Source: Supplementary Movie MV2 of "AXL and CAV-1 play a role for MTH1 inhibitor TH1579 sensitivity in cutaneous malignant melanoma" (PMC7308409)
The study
The authors treat human melanoma cell lines with TH1579, a compound that inhibits MTH1 (an enzyme that removes oxidised nucleotides from the nucleotide pool), and test what it does to cell division, oxidative stress, DNA damage and survival.

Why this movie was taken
It is one of four movies (MV1 to MV4) cited for time-lapse of A375 (BRAF mutant) and A375VR4 (an A375 subline resistant to the BRAF inhibitor vemurafenib), with TH1579 at 250 or 500 nM. Cells stably express histone H2B-GFP, so the bright signal is chromatin; brightness differs between cells. Single panel, greyscale, fluorescence. The file does not state the line or treatment; from its place in the series it is probably A375 with TH1579, dose unknown. The printed clock runs from 00:00 to 24:00, read as hours:minutes, in 145 frames (about 10 min apart). No scale is given.

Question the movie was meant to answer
How do the nuclei behave over 24 h, do cells enter and complete mitosis, how long does it take, and what becomes of each cell?

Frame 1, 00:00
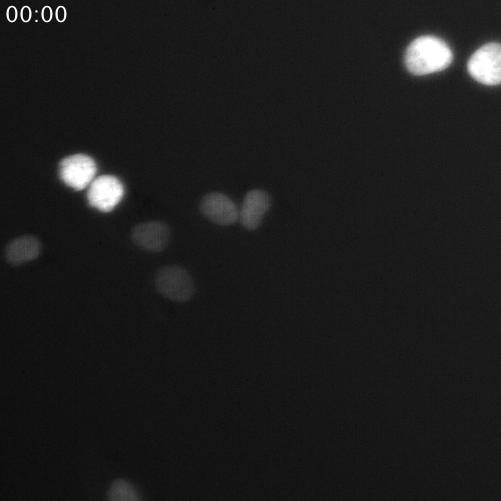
These are human melanoma cells, probably A375 exposed to TH1579, seen only through their chromatin, because H2B-GFP is built into nucleosomes; cytoplasm, membrane and spindle are invisible. A cycling cell normally replicates its DNA within an intact nucleus, then condenses its chromosomes, aligns them on a spindle and separates them once every kinetochore is properly attached, which satisfies the spindle assembly checkpoint. In most cultured human lines, mitosis takes about an hour, so frames 10 minutes apart should resolve its main steps. TH1579 could disturb this in two ways: by blocking MTH1, so that oxidised nucleotides enter DNA, and, as other work reports, by impairing microtubules and holding cells in mitosis. The movie tests whether cells enter division, how long they stay there and how they leave.

At the start all ten visible nuclei, two of them cut off by the field edge, appear to be in interphase: they are rounded or oval with smooth outlines, and none shows a metaphase plate, separating chromosome masses or fragments. Saturation hides fine texture in the brightest four, so early prophase there cannot be excluded. Brightness here mainly reflects reporter level; the closely paired nuclei of matching brightness are probably sisters from recent divisions, with inherited H2B-GFP.

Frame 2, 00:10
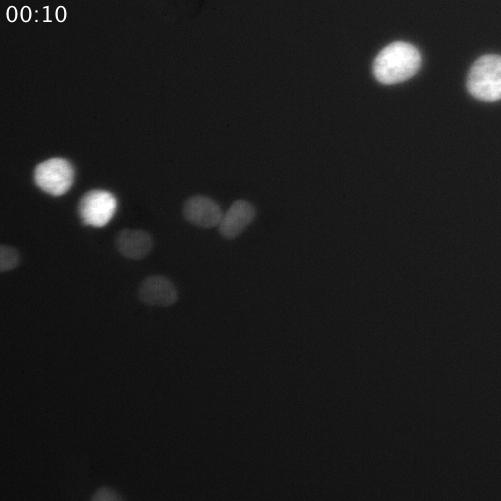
All ten cells stay in interphase: each nucleus is still a single smooth-edged body, with no condensed plate, separating chromosomes or fragments. What changes is spacing. Most dim nuclei shift together, which is probably field drift rather than migration. Against that shared shift, the two brightest pairs move apart, and the pair that nearly touched now has a clear gap of about half a nuclear diameter, while the dim touching pair stays in contact.

If these pairs are sisters, as their matching brightness suggests, the cells are probably spreading and crawling apart early in G1, each nucleus being carried by its cell's cytoskeleton. Separation fits that reading but does not prove it, since unrelated motile neighbours could do the same. Several bright nuclei also look slightly larger and less saturated, with some mottling. That could be post-mitotic decondensation and flattening, but a small focus change would look the same. No effect of TH1579 can be read yet.

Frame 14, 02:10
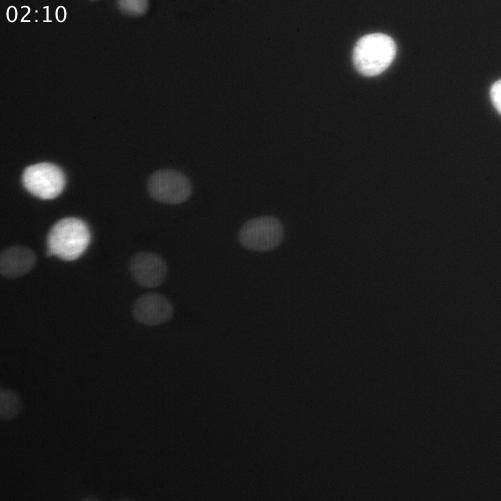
All the cells I can follow stay in interphase for these two hours: none condenses its chromosomes or divides. With so few cells and a cycle of roughly a day in many cultured lines, that is not evidence of arrest.

The cells are motile, and each nucleus is probably carried and turned by its cell's actin and microtubules. The dim touching pair stays together until about 01:10, then parts by roughly a nuclear diameter, while the two dimmest neighbours come together and barely separate again. The left bright pair touched again by 00:30 before parting, so its earlier separation was not steady post-mitotic spreading. The parting dim pair and the lower bright nucleus have enlarged modestly, consistent with G1 growth or flattening.

I should correct "smooth-edged": the lower bright nucleus carries a small persistent chromatin bud, already present at 00:10. It may be a nuclear bleb or attached micronucleus, perhaps from an earlier segregation error; its link to TH1579 is unknown.

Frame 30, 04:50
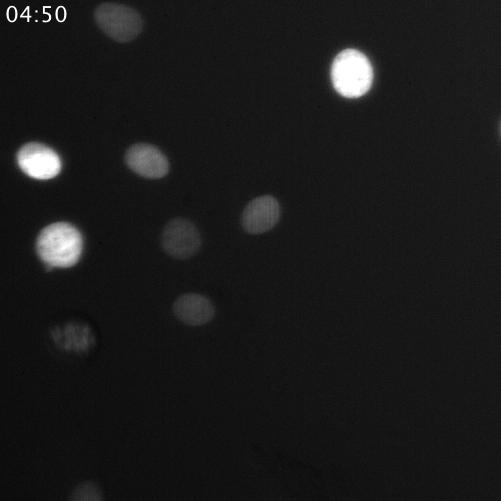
One melanoma cell has entered mitosis, the first in this movie. The dim cell that crawled in from the left edge kept a single, slightly indented interphase nucleus through 04:20; by 04:40 its chromatin has resolved into coarse clumps and strands with a ragged edge, which persist at 04:50. This fits late prophase or prometaphase, when condensin compacts the chromosomes under CDK1 control. The dark rim around them probably marks a rounded cell body, though the membrane is unlabelled. Apoptosis is less likely, since the chromatin has not collapsed into smooth, dense balls. No metaphase plate is visible yet, which is normal this early, so TH1579's effect depends on how long alignment takes from here.

The other cells I can follow remain in interphase. The two dimmest neighbours parted clearly by 02:40, and the bright nucleus kept its bud. The first nucleus at the left edge leaves view by about 04:20 and the outermost bright one at the right edge is almost gone by 04:50, so both fates are lost. The upper-left bright nucleus looks smaller and brighter at 04:50, possibly from rounding, early condensation or focus.

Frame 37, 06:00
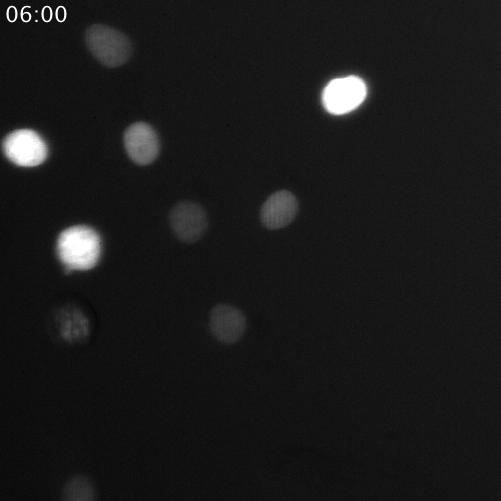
The melanoma cell that entered mitosis is still there, at least 70 minutes after its chromosomes first appeared condensed, which is already slow if mitosis normally takes about an hour. Its chromosomes stay in coarse clumps that change outline from frame to frame, sometimes elongating as at 05:50, but they never settle into a lasting metaphase plate or separate. This is a prolonged prometaphase-like state: unattached kinetochores are probably keeping the spindle assembly checkpoint active, so APC/C-Cdc20 cannot trigger anaphase. TH1579's reported effect on microtubules would fit, but one cell without a control cannot show it, and a plate lying face-on could be missed.

The upper-right bright nucleus contracts, brightens and gains a shallow notch by 06:00. Early condensation, cell rounding or a focus change could each explain this, and saturation hides its chromatin texture. The upper-left bright nucleus remains a smooth oval, weakening my suggestion of early condensation there. The lower bright nucleus keeps its bud, and the other cells I can follow stay in interphase.

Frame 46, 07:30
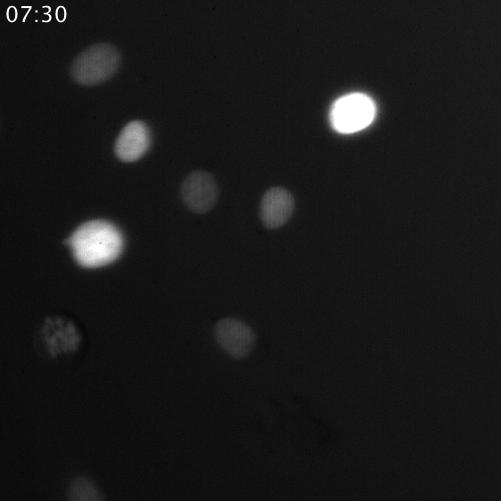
The dividing melanoma cell is now held in mitosis, at least 2 h 40 min after its chromosomes first appeared condensed. At 06:20 the chromatin briefly forms a ring around a darker centre, which could be chromosomes arranged around a spindle seen end-on, but by 06:30 it is scattered clumps again. At 07:30 separate rod-like pieces lie across the rounded cell. Repeated failure to hold an arrangement makes an overlooked face-on plate less likely and suggests weak or unstable spindle attachments, with the checkpoint probably still blocking anaphase. The separate, compact chromosomes also argue against slippage or apoptosis so far. This fits TH1579's reported mitotic effect, but remains one cell without a control.

The upper-right bright nucleus has lost its notch and is a smooth oval, so early condensation now looks unlikely. The bud stays attached as its nucleus enlarges or flattens and moves from its underside to its left, probably because the nucleus rotates. The upper-left bright cell crawls out of view by 07:20, so its fate is lost.

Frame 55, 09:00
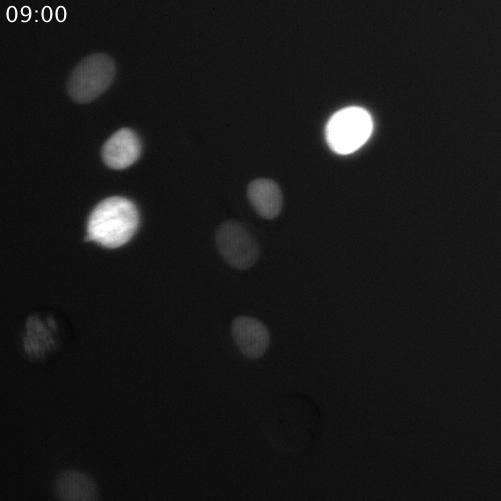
The melanoma cell in mitosis remains arrested, now at least 4 h 10 min after its chromosomes first appeared condensed. Their arrangement keeps changing, with a patchy, open outline at 08:30 and coarse clumps again by 09:00, but no lasting plate or anaphase appears. The spindle checkpoint is probably still keeping cyclin B-CDK1 active. Neither a re-formed smooth nucleus nor dense apoptotic balls are visible, so the cell has not yet slipped out of mitosis or died.

The budded nucleus may be starting prophase: its chromatin becomes mottled and is coarsely streaked by 09:00. Its outline stays intact and its size similar, so reduced saturation or focus could also expose this texture. Its bud turns to the lower left.

The dimmest nucleus travels more than its own length toward its neighbours and enlarges, probably as its crawling cell flattens. A faint round outline without chromatin signal, clear from 08:20, resembles the arrested cell's rim; it may be a rounded cell lacking detectable H2B-GFP, but its division state cannot be read.

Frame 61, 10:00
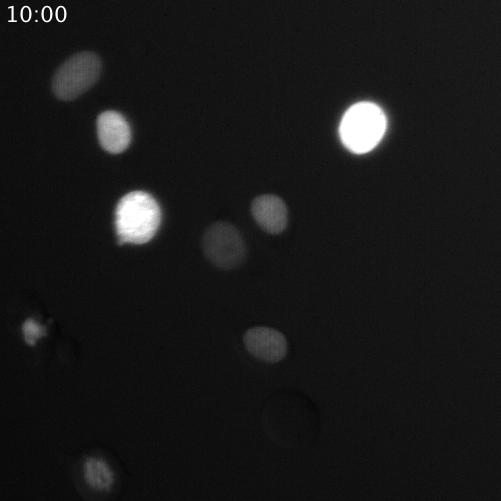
The first mitotic melanoma cell is probably dying without dividing. Its chromosomes stay in coarse clumps until 09:40, nearly five hours after they first appeared condensed, then draw into a much smaller, brighter, knobbly mass by 09:50. By 10:00 rounded outlines bulge beside it, resembling apoptotic blebs. In other prolonged arrests, gradual loss of Mcl-1 while cyclin B-CDK1 stays active can let caspases win before slippage. Slippage should instead loosen chromatin into a larger nucleus, and no paired anaphase masses appear; an edge-on plate remains possible until the next frames.

A second cell, at the lower field edge, enters mitosis: its smooth nucleus turns granular at 09:10 and clumped by 09:20. By 10:00 its chromosomes form a broad, ragged oval inside a rounded cell, perhaps partly gathered but not a clear plate. At about 50 minutes, this is not yet abnormal.

The budded nucleus stays streaked, then shrinks, brightens and roughens at its edge by 10:00, strengthening the case for prophase. Its bud remains attached.

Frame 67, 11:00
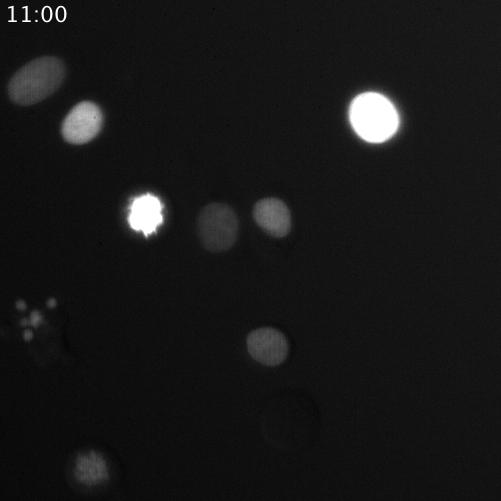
The first arrested melanoma cell has died in mitosis. Its compact chromatin is still largely one mass at 10:10, then splits by 10:20 into smooth, separate balls that persist to 11:00. This apoptotic pattern probably reflects caspase-driven breakup and rules out the edge-on plate I had left open. The cell spent about five hours with condensed chromosomes and showed no anaphase.

The budded nucleus does enter mitosis: chromosome arms project from a ragged mass at 10:10, so its envelope probably broke down after 10:00. By 10:20 the chromosomes gather into a smaller, spiky cluster, off-centre in a rounded cell, and stay there without a clear plate. Fifty minutes is not yet abnormal, and saturation hides the interior; the bud can no longer be distinguished.

The lower-edge cell is now delayed, with chromosomes still in a ragged, streaked mass about 1 h 40 min after clumping. Another slow, unaligned mitosis strengthens the case for a spindle defect, though without a control TH1579 cannot be assigned as the cause. The other labelled nuclei remain in interphase.

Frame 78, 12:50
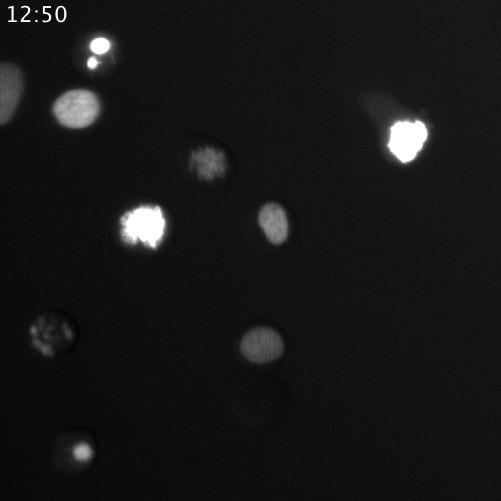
A second melanoma cell now dies without dividing: the lower-edge cell's clumps are still scattered at 11:20, about two hours after condensing, then collapse by 11:40 into a compact mass that becomes one smooth, dense ball by 12:50. This fits apoptosis from mitosis, again without anaphase. The budded cell's chromosomes remain ragged about 2 h 40 min after mitosis was clear, so it too is delayed.

The dimmest cell shifts away from its neighbour, its nucleus shrinks and brightens by 11:40, and by 12:00 its chromosomes are clumped, with no lasting plate by 12:50.

The upper-right bright nucleus stays smooth through 12:30, then is smaller and lumpy by 12:50 with a faint haze beside it. Envelope breakdown could release unbound H2B-GFP into the cytoplasm; mitotic entry and early death both remain possible.

Where the first cell died, a rounded body now holds many small clumps. It is probably the swelling corpse, but resembles scattered chromosomes, so "has died" was too firm. Two dense balls drifting in are probably apoptotic debris of unknown origin.

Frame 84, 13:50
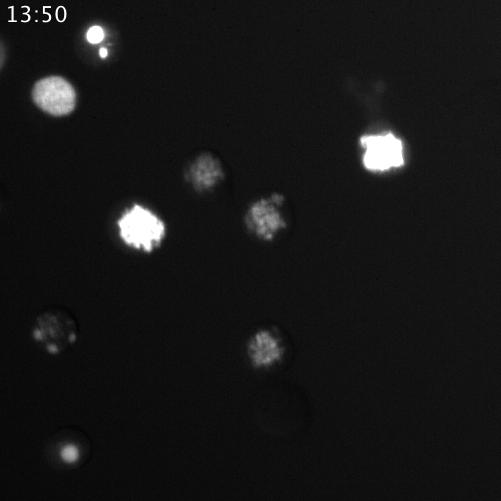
Melanoma cells keep entering mitosis and none leaves through anaphase, so five of the labelled cells now hold condensed chromosomes and only one whole nucleus remains in interphase, beside another drifting out of view. Entry itself is brisk: the nucleus right of the dimmest mitotic cell turns mottled at 13:00 and is ragged clumps by 13:10, and the one below it becomes grainy at 13:10 and clumped by 13:20. Traced back, the first belonged to the dim pair that touched until about 01:10 and the second to the two dimmest nuclei, so their close timing is probably not that of sisters. Neither forms a plate by 13:50, which is not yet abnormal.

The upper-right bright cell is now better read as mitotic than as dying, because its chromatin keeps changing its jagged outline instead of collapsing into smooth balls. The budded and dimmest cells stay unaligned after about 3 h 40 min and 1 h 50 min. This accumulation points to failed checkpoint satisfaction rather than blocked entry, though without a control.

The first arrested cell's clumps dim, leaving a few peripheral spots, which favours a degrading corpse. The lower-edge cell's ball persists.

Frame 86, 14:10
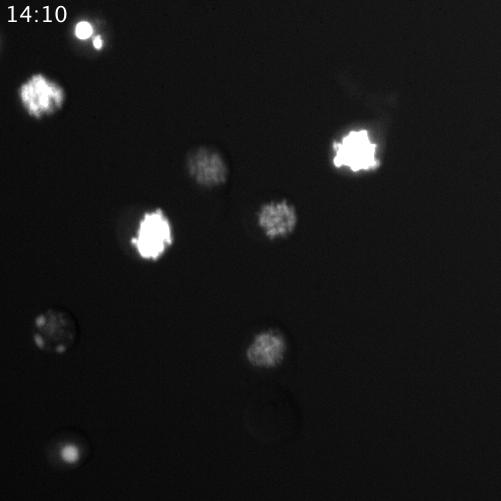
The last whole interphase nucleus in view now enters mitosis, so six labelled melanoma cells hold condensed chromosomes at once and none has reached anaphase. At the upper left, its chromatin is finely mottled at 13:50, coarser within a still-intact outline at 14:00, and ragged, bright clumps by 14:10. Condensin-driven compaction and probable envelope breakdown thus take about 20 minutes, so entry remains quick while exit is what fails.

The cell right of the dimmest one gathers an outlying chromosome clump into its main mass by 14:00. This could be partial congression by microtubule motors, or rotation, but no plate follows about an hour after condensation. The budded cell's chromosomes form a ragged oval, too broad and too brief to call a plate, after about four hours in mitosis. The checkpoint is probably still unsatisfied there.

In the first cell's probable corpse, the peripheral spots change position around the rim, perhaps as it tumbles. The lower-edge ball is unchanged.

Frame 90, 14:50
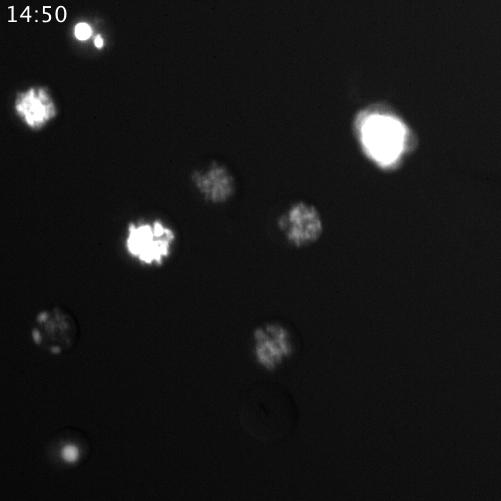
The upper-right bright cell is still without anaphase about two hours after its chromosomes became lumpy, and its state is hard to read. Its chromatin is smooth-edged at 14:20, jagged again at 14:30 and smooth from 14:40; by 14:50 it looks about half as large again as at 14:10, inside an uneven haze that bulges to one side. Because chromosome texture came back at 14:30, a rounded cell moving in and out of focus, or blebbing, is more likely than decondensation into a nucleus. Early apoptosis with H2B-GFP leaking from chromatin is still possible, and saturation hides the interior. Separate dense balls or a spread nucleus would point to death or slippage.

The other five mitotic cells stay unaligned. The budded cell's oval opens into ragged, notched clumps after about 4 h 40 min, close to when the first cell collapsed. The cell right of the dimmest again has an outlying clump, so any congression there did not hold. The newest entrant forms no plate at 40 minutes, not yet abnormal. The first corpse and lower-edge ball persist.

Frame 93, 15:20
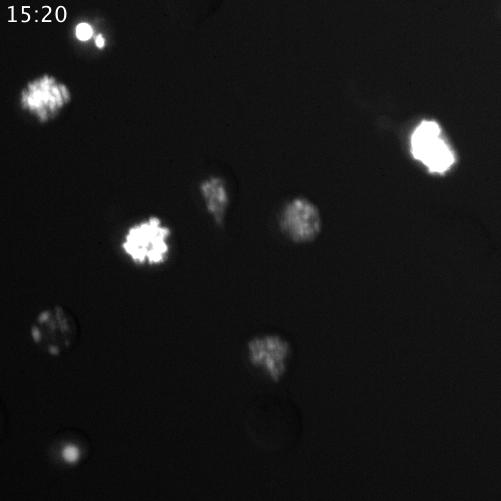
The upper-right bright cell has not settled into death or slippage. Its chromatin is compact and jagged again by 15:00, which weighs against decondensation, and by 15:20 it is an elongated, waisted mass carried more than its own width away, with faint haze trailing behind. Probably the cell body is blebbing or contracting and pushing its chromosomes about, but early death remains possible; the two lobes stay joined, so this is not anaphase.

The budded cell remains in ragged clumps after about 5 h 10 min, as long as the first cell lasted and far longer than the lower-edge cell's 2 h 20 min or so, so the time a cell survives arrest varies. The dimmest cell's chromosomes draw into a narrow, tapered mass by 15:20, perhaps gathered toward a defective spindle pole or starting to collapse. Its right-hand neighbour takes in the outlying clump and becomes rounder and more even; early decondensation or defocus could both do this. The lower and upper-left cells still lack plates, the latter now beginning to run late.

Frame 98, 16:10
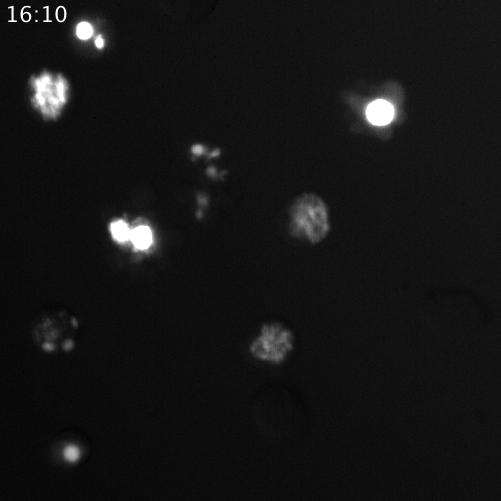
Two arrested melanoma cells die and a third probably begins to, within about 20 minutes of one another and none after a recognisable anaphase. The budded cell's ragged chromosomes collapse into a lobed mass with faint blebs between 15:30 and 15:40, about 5.5 h into mitosis, and become two dense balls by 16:10. The upper-right cell's chromatin still fills a large mass at 15:40, then shrinks to about half that area by 15:50 with faint blebs around it and becomes a smooth ball, so apoptosis is now the better reading there.

The dimmest cell's chromatin forms a plate-like bar at 15:30, but shortens by 15:40 and breaks into several unequal pieces by 15:50. The pieces spread along the bar's own length rather than across it, which argues against anaphase; blebbing of a dying cell or chaotic segregation could both scatter them.

These changes came roughly 3 to 5.5 hours after entry, so survival varies; caspases probably won before slippage in the two clear deaths. The three remaining mitotic cells lack lasting plates after about 2 to 3 hours. The dimmest cell's right-hand neighbour shows coarse clumps again, against early decondensation.

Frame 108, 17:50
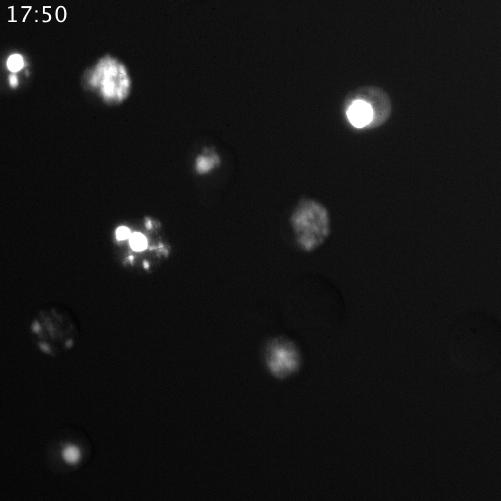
The dying melanoma cells move from chromatin collapse to breakdown of the corpse, while three cells remain in mitosis. The budded cell has swollen by 16:30 into a round body filled with diffuse H2B-GFP around its two dense balls, probably histone freed from degraded chromatin. By 17:20 the haze fades and bright clumps remain, suggesting that soluble histone leaks through a failing membrane or aggregates. This resembles the first cell's clump-filled body, strengthening that corpse reading. The upper-right cell's blebs also give way to a smooth, rounded body, consistent with late swelling.

The dimmest cell's scattered pieces form a curved string at 16:40, then gather into one small, lobed mass by 17:20. They were therefore not yet settled apoptotic bodies; retracting blebs could draw them together. The mass's small size favours death over slippage.

The remaining three show no anaphase after about 3 h 40 min to 4 h 40 min. The lower cell's chromatin blurs around a brighter centre at 17:50, which may be early collapse, decondensation or defocus.

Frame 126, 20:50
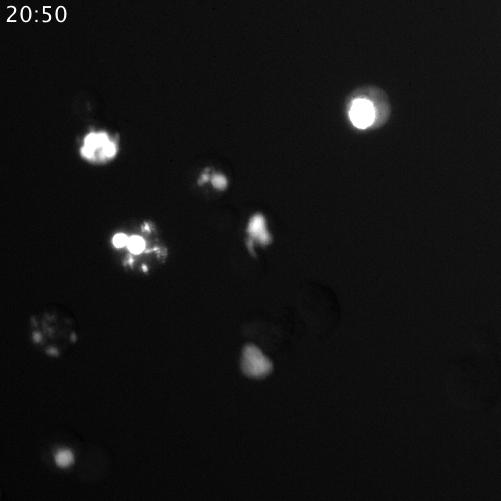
The last three mitotic melanoma cells outlast most of the others, and two now probably begin to die, still without recognisable anaphase. The dimmest cell's right-hand neighbour keeps clumped chromosomes through 20:20, then collapses by 20:50 into a small, bright mass with a trailing tail, about 7.5 hours after condensing.

The lower cell's chromatin regains clumps by 18:40, so its earlier blur was probably defocus, narrows by 19:10 and makes a plate-like bar with protruding arms at 19:30. Alignment does not last: by 19:40 the bar is thrown more than its own length, against its neighbour, with a drawn-out tail, probably by violent blebbing. It returns with faint flecks at 19:50 and condenses at 20:10 into a smooth mass about half as large, favouring apoptosis.

The upper-left cell shows a narrow plate at 19:50 and 20:00, then broad chromatin from 20:10, probably one plate turning face-on. At 20:40 a shorter, sharp bar lies about a nuclear diameter away, with two tiny chromatin specks trailing behind it and a faint, nearly empty lobe beyond. No matching second mass appears, so nearly all the chromosomes probably went to one side; by 20:50 they form a lobed, partly open mass. The cell may be leaving mitosis or collapsing.

The dimmest cell settles into a dense ball with smaller pieces from about 19:30, strengthening the death reading.

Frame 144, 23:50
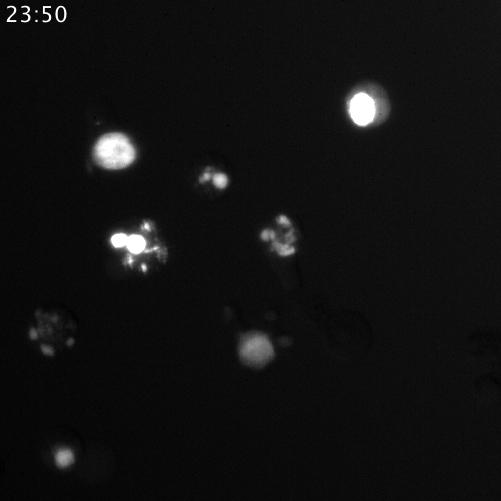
The upper-left melanoma cell is probably escaping arrest by mitotic slippage, becoming the first here to rebuild a nucleus. Its lobed chromosome mass rounds by 21:20, then gradually enlarges into a smooth, faintly mottled single oval by 23:50, about as large as its nucleus before mitosis. In other arrested cells, cyclin B is slowly degraded until mitosis can no longer be sustained and the cell exits as a tetraploid [PMC3006339]. Its H2B-GFP signal at 23:50 is close to that of the whole chromosome set at 20:20, so no daughter set has been lost and the nucleus is probably tetraploid, though a failed anaphase that put both sets into one nucleus remains possible. A faint lobe with small chromatin specks stays beside it; it could be a bleb or the nearly empty half of an attempted cytokinesis.

The dimmest cell's right-hand neighbour dies instead: its chromatin scatters by 21:10, and the pieces keep shifting, probably carried by a blebbing body, ending as separate clumps.

The lower cell's chromatin jumps about as a rounded, diffuse mass with faint satellites, and its bright area stays at roughly half that of its interphase nucleus. Apoptotic blebbing therefore fits better than slippage with micronuclei, which is not excluded. The older corpses barely change.

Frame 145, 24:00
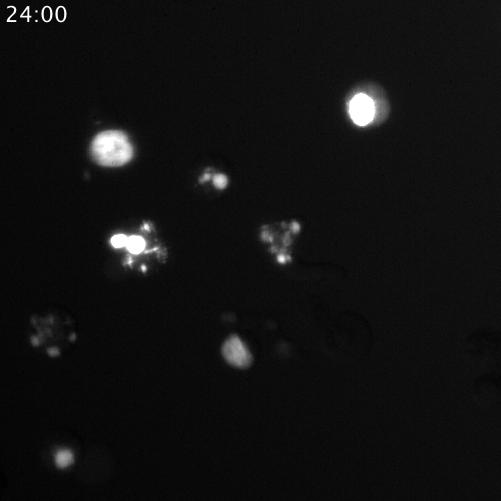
The lower melanoma cell is still changing shape as the movie ends, so its fate stays open. Within 10 minutes its diffuse, round chromatin mass becomes a smaller, sharp-edged, faintly streaked oval, moves about half its width and its faint satellites shift. That is fast for remodelling of a settled nucleus; a blebbing, rounded cell is probably tumbling its chromatin back into focus, which leans toward death without excluding slippage with micronuclei. The upper-left cell keeps its smooth, mottled single nucleus, supporting slippage. The dimmest cell's right-hand neighbour reshuffles its fragments again, so its body is still moving during breakdown; the older corpses barely change.

Over 24 h, eight labelled cells entered mitosis and none showed a recognisable anaphase: six probably died after about 2 to 8 hours, one probably slipped and one is unresolved, while four others left view in interphase. Entry works but exit fails, consistent with TH1579's reported spindle effect, though without a control this movie cannot assign the cause or test MTH1's role.

